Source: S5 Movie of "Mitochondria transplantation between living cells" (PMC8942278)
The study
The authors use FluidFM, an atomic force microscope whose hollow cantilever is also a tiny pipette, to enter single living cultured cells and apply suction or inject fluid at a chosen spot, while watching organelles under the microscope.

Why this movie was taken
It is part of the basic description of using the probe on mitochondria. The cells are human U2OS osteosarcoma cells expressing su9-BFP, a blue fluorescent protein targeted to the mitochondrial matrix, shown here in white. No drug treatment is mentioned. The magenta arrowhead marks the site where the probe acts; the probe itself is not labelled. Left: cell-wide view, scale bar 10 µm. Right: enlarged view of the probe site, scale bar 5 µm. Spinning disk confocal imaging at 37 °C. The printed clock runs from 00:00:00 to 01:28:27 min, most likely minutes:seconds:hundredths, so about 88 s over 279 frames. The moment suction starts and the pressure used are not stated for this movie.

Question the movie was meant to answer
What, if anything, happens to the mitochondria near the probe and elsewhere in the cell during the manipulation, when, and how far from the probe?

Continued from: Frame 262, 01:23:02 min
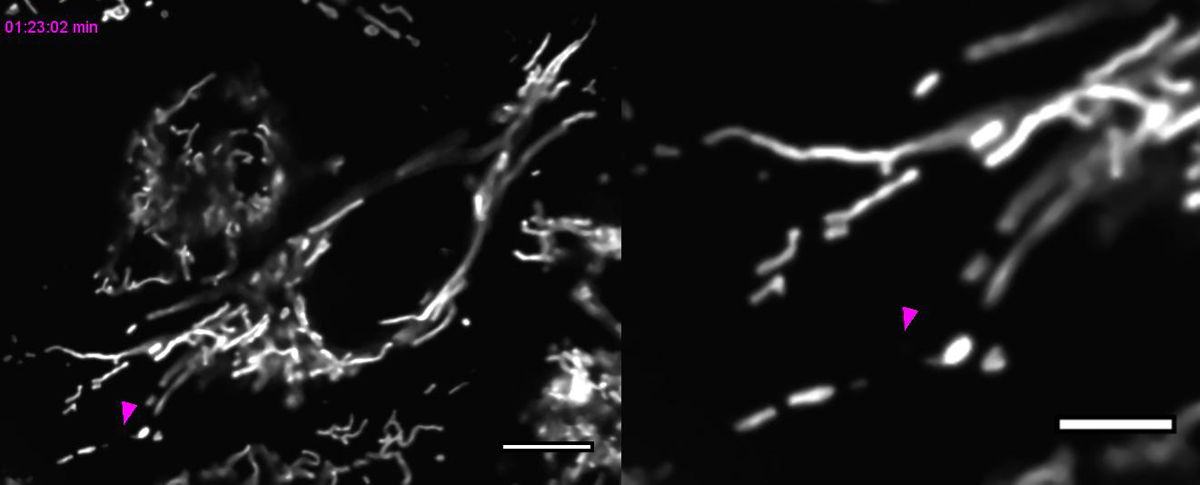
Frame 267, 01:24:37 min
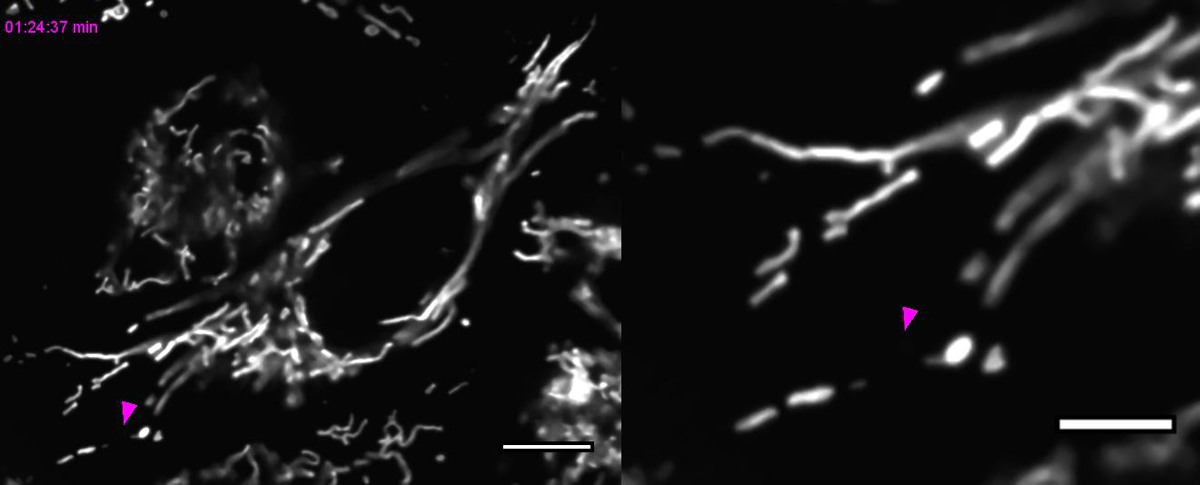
The divided mitochondrion stays at rest over this 1.6 s. The part still joined to the network keeps its smooth taper and the position of its new end, while the bead beside the probe neither rounds off its faint tail nor moves toward the arrowhead. The tip-side fragments also keep their place and su9-BFP signal. The network-joined tubule remains slightly soft along with its unconnected neighbours, again fitting focus rather than a leak.

Only separate rods 5-6 µm from the probe remodel. The outermost one loses the small projection on its end and becomes a plain rod, much as its earlier fork did, while the stepped rod beside it relaxes into a smooth curve; they do not visibly fuse. Brief pulls by motors or ER contacts, or simple tilting, could explain this. Such flexing was present before pearling, so it suggests that nearby cytoplasm still supports ordinary mitochondrial movement after the manipulation.

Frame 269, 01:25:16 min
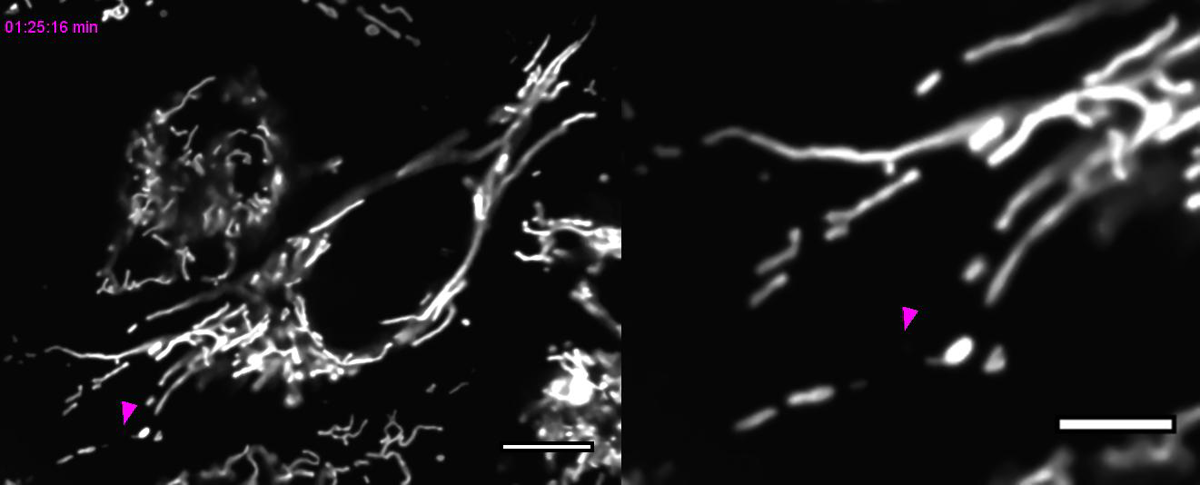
The divided mitochondrion is still at rest, and the part joined to the network has kept its matrix. Over about 0.6 s its su9-BFP signal recovers into a sharp, continuous, unbeaded line ending at the same new tip. The parallel tubule, the short rod beside its end and the nearby perinuclear mitochondria sharpen with it, while rods in the thin periphery dim slightly. That opposite change again marks a small focal shift, and the recovery argues against a lasting leak from the cut end, as the previous notes inferred.

The sharper view also shows that pearling has left no sharp constriction along this stretch, so the tubule probably regained its shape almost fully once tension fell. Near the perinuclear mass it passes through a small loop, but whether this is a true branch or overlapping tubules cannot be told. The bead beside the probe keeps its faint tail, and the tip-side fragments do not move, so no further uptake or rejoining occurs.

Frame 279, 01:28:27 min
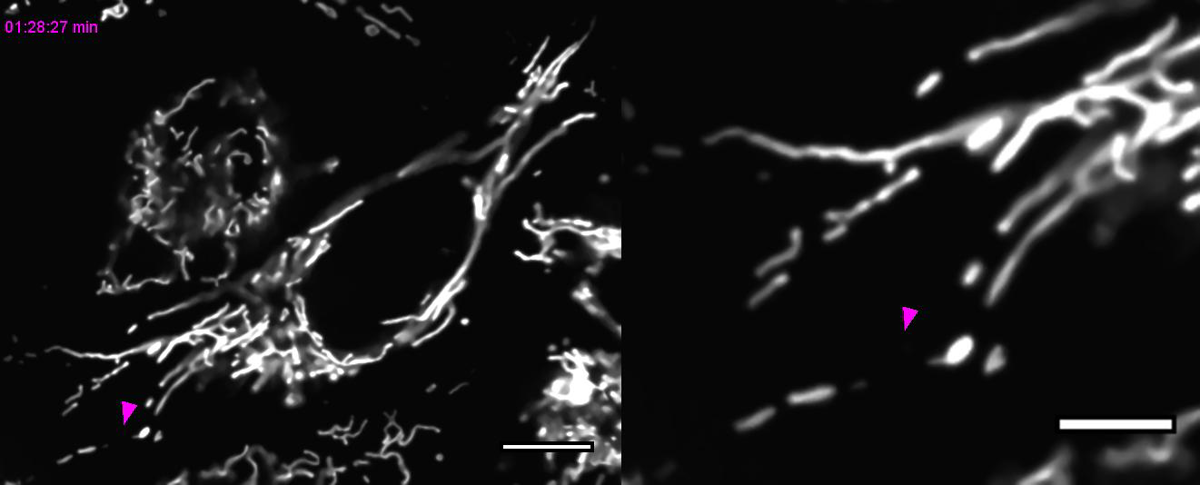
The divided mitochondrion ends the movie at rest: over these last 3.2 s it neither rejoins, divides again nor loses visible matrix. The part still joined to the network keeps its smooth taper, its new end and the small loop near the perinuclear mass. About 19 s after the thread parted by this clock, the break therefore persists, but the gap is too recent to say whether fusion will repair it. The bead beside the probe does not advance, and its tail still lies along the tubule's former course rather than toward the arrowhead, so nothing visible still attaches it to the probe.

The separate rod with the hooked end, 5-6 µm from the probe, becomes clearly uneven along its shaft. Swellings spaced a little over 1 µm apart stand out as the signal between them drops to about half theirs, and the join to the lower arm of its hook weakens. Other mitochondria show no focal change over these seconds, so this is probably real mild beading. The swellings remain broadly joined, unlike the earlier pearls. It comes more than 10 s after the probe's last visible hold, so a delayed response, light damage, which can bead mitochondria in fibroblasts [PMC11853634], and ordinary remodelling all remain possible. A short perinuclear mitochondrion also flexes its end into a small foot, probably through motors or ER contacts.

Across the movie, full pearling, loss and lasting division are confined to the target mitochondrion, while the wider network stays tubular.

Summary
A mitochondrion is a membrane tube whose shape depends on tension, attachments and its enclosed matrix. Here, su9-BFP marks the matrix of a tubule running from the perinuclear network to a free tip. For about 45 s it stays continuous; repeated dimming and recovery, shared with unconnected mitochondria and a neighbouring cell, reflects focus. The segment facing the probe shifts up to about 0.7 µm away from 17 s, then returns to its starting place between 34 and 45 s, becoming thicker and stepped, possibly under an early weak pull. From about 46 to 49 s it bows toward the probe, and at about 49 s it pearls within roughly a second into beads joined in places by faint threads, probably because of raised membrane tension.

Between about 57 and 68 s, the bead at the probe is drawn to a point and nearly vanishes, probably aspirated. At about 69 s the nucleus-side thread parts. Over the next eight seconds or so, the network-joined beads merge back into a smooth tubule. Meanwhile the strand from the surviving middle bead to the probe site fades, and the last signal there disappears at about 74 s. From 79 to 88 s, the fragments and new end stay at rest, without visible rejoining.

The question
The target mitochondrion pearls in about one second, loses a bead at the probe, and divides. Beading reaches about 8 µm along it in both directions (complete by about 49.5 s), the apparent uptake is at the arrowhead (by 01:08:05), and the thread parts about 3 µm away at about 69 s and is still parted at 01:28:27. Separate rods 5-6 µm from the probe and the wider network remain tubular, with ordinary local remodelling, except that one such rod becomes mildly beaded at the very end.

The movie answers what happens, when and how far clearly, but the cause only partly. Suction onset, the probe and the outer membrane are unseen, so uptake into the probe and complete division of both membranes are inferred. In the study's companion outer-membrane movie, outer-membrane signal bridges matrix beads, so a lost matrix thread alone does not prove division.

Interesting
First, pearling reverses within seconds on the nucleus side after the thread parts. This suggests tension, with matrix flowing back from the network. Companion movies from this study support that: pearling near the probe appeared without a matched rise in matrix calcium, whereas breaching the plasma membrane raised it across the cell and rounded the whole network. I am fairly confident in the reversal, somewhat less in the cause, because calcium was not imaged here. Repeated pull and release with membrane-tension and calcium reporters in the same cell could test it.

Second, tip-side fragments stay separate and compact while the network-joined part recovers. They may have sealed early, leaving no matrix supply. Moderate confidence; matrix photoactivation and an outer-membrane marker would test continuity. In other U2OS cells pressed with an AFM tip, division needed Drp1 [PMC5679753], so Drp1 imaging or knockdown would test whether this faster division is purely mechanical.

Third, the rapid beading follows the pulled mitochondrion, sparing unconnected rods closer to the probe than its farthest beads. Even the small C-shaped mitochondrion nearby elongates without beading, though a mitochondrion that short may be unable to pearl. Tension may therefore spread along the organelle rather than through cytosol. The one rod that beads mildly some 35 s later could be a slow response, light damage or chance. Fairly confident in the pattern, but this is one cell. Pulling beside, rather than on, a long tubule while imaging calcium and microtubules would test it.

